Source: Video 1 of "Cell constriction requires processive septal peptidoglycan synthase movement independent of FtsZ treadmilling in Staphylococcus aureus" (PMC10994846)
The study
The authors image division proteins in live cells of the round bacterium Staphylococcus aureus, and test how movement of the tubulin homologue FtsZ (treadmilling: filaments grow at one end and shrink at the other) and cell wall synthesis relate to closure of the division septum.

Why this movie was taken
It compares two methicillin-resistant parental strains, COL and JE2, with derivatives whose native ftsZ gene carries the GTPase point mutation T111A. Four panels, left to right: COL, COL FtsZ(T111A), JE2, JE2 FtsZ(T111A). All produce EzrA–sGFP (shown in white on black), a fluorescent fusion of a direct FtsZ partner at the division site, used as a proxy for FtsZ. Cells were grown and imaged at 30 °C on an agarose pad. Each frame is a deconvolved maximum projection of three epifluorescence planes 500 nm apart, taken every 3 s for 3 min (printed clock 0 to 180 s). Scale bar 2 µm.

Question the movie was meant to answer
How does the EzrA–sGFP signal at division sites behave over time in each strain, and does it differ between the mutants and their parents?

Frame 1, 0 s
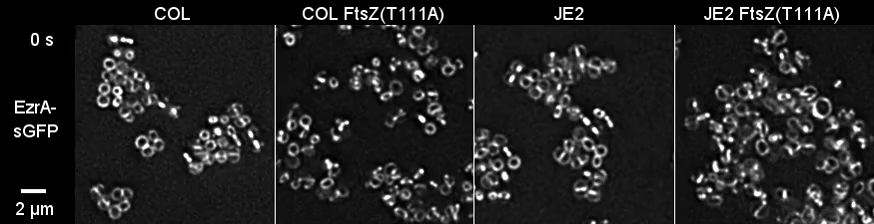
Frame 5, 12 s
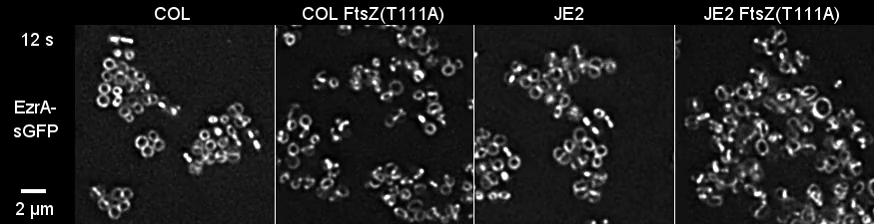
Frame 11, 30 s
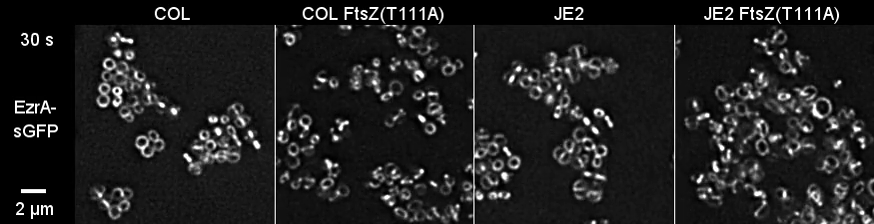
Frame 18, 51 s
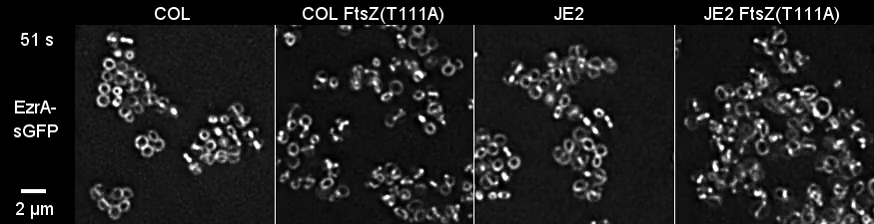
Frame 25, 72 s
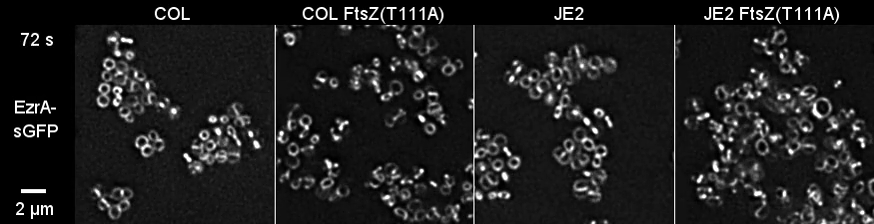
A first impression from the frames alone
EzrA is nearly immobile in T111A septa of both backgrounds, yet the mutants carry wide rings, small rings and compact spots. Seen: bright places in mutant rings and bars stay put for 3 min, while parental patterns rearrange within seconds; the earlier notes measured four to five times less loss of similarity in the mutants. Also seen: both mutants contain large open rings together with small bright rings, bars and compact spots. Inference: if the small structures are late septa, cells with slow FtsZ turnover still progress through constriction, so the speed of FtsZ treadmilling may not set the pace of closure. Two unrelated parents giving the same result argues against a background mutation. The movie alone cannot give closure rates.

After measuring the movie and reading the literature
Septa close although FtsZ has nearly stopped moving
In two strain backgrounds of Staphylococcus aureus, a mutation that nearly freezes the division protein FtsZ does not stop the division ring from closing, which is the main result of the paper the movie comes from.

Bacteria divide by building a wall across the cell, guided by FtsZ filaments that crawl around the division site. The first reader saw that the GTPase mutation T111A nearly stops this movement in two methicillin-resistant backgrounds although rings of many sizes are present, and suggested that crawling speed does not set closure speed.

What could not be tested comes first. This movie lasts 3 min and cannot show closure. My Video 2 tracking is biased toward shrinking rings, so equal closure rates rest on the paper. The cause (the T111A change itself) was not tested by restoring wild-type ftsZ in anything I saw.

The immobility is seen. All 43 COL T111A and all 57 JE2 T111A sites changed less than the median parental site, with little overlap. Median loss of similarity beyond frame noise was 0.008 against 0.041 and 0.010 against 0.051 at 15 s. The ratio is about five at 15 s but two at 120 s. Drift and bleaching are small.

Several results limit this. The measure drops with the FtsZ blocker PC190723 (0.014 against 0.061), but also partly in ColPBP1TP and with DMPI, where treadmilling is normal, so it is not a pure treadmilling readout. Direct patch tracking found fewer directed segments in mutants (5/1252 against 23/680; 6/1425 against 33/736), but time-shuffled COL gave nearly the same rate as real COL (14/464), so only the JE2 comparison stands.

The mixture of structures is also seen. Bright components under 0.5 um make up 17 of 71 to 23 of 66 in COL T111A and 15 of 82 to 26 of 73 in JE2 T111A, against 2 to 4 of 29 to 44 in parents; at a low threshold the excess weakens or vanishes. This argues against reading them simply as late septa. Clusters or spiral fragments are possible, but untested.

In Video 2, 21 of 44 COL T111A and 4 of 26 JE2 T111A tracked rings clearly shrank, against 42 of 148 and 8 of 22 in parents. Mutant rings can shrink, but JE2 T111A has a lower share (p = 0.11) and a shallower overall slope, so mild slowing is not excluded by my data.

The source paper reports the finding as its headline: treadmilling falls from about 40 to 0.3-0.4 nm/s while constriction stays at 18.0 against 18.0 and 14.6 against 15.1 nm/min. Synthase speed is unchanged, growth is slightly slower, and septa can be misplaced. In B. subtilis treadmilling still speeds closure. The conclusion is right but is the paper's own.

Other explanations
1. Many of the excess mutant objects under 0.5 um are not late septa but static clusters, edge-on patches or parts of spiral septa (about 60 %, inference). For: 17-23 of 66-71 and 15-26 of 73-82 components vs 2-4 of 29-44 in parents; spiral septa and mixed cell size reported. Against: excess depends on threshold; COL T111A septum stages are normal, open 20 vs 19 %, closed 14 vs 15 %. Untested, as there is no membrane marker in the movie. It weakens the reader's route, not the conclusion.
2. Bleaching, focus, drift or noise (under 5 %): against, a check and the matched JE2 noise; COL noise is not matched.
3. Lower pattern change for reasons other than slow treadmilling, such as septum stage or brightness (about 15 % as a contributor): for, PBP1TP and DMPI also lower the measure; against, the paper's kymographs.
4. EzrA no longer reports FtsZ in the mutant (about 5 %): untested here.
5. Background mutation (under 5 %): two backgrounds and a drug agree; complementation untested.
6. Closure slows in proportion to treadmilling, about 100-fold (under 2 %): contradicted by checks, and by 25 of 70 mutant rings shrinking visibly. A mild slowing in JE2 T111A is not excluded by my data.

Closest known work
PMC10994846 (opened, source): same movie, strains and conclusion, with constriction rates; nothing of the main claim is left as new.
PMC12272431 (opened at matching passages, review): S. aureus already septating finishes when FtsZ dynamics are blocked, citing Monteiro 2018 Nature (not opened).
PMC8079713 (opened at matching passages): B. subtilis; treadmilling dispensable after initiation, but it still speeds constriction, which differs.
PMC10994842 (opened at matching passages): B. subtilis; PBP2B motion driven by wall synthesis; notes the S. aureus result.
PMC6386697 (search abstract only): S. pneumoniae FtsZ and PBP2x:FtsW movement.

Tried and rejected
Template ring detector: labelled spots as smallest rings and crashed. Automatic ring kymographs: no motion even in parents, failed positive control. Directed patch tracking: fails its shuffle control in COL, works weakly in JE2. Ring versus compact mobility: lower in mutants for both classes (COL rings 0.054 vs 0.023, compact 0.055 vs 0.018; JE2 rings 0.075 vs 0.047, compact 0.041 vs 0.019), few sites. Ring tracking in Video 2: biased, existence test only; JE2 panels cut at frame 21 because they stand still after 60 min.

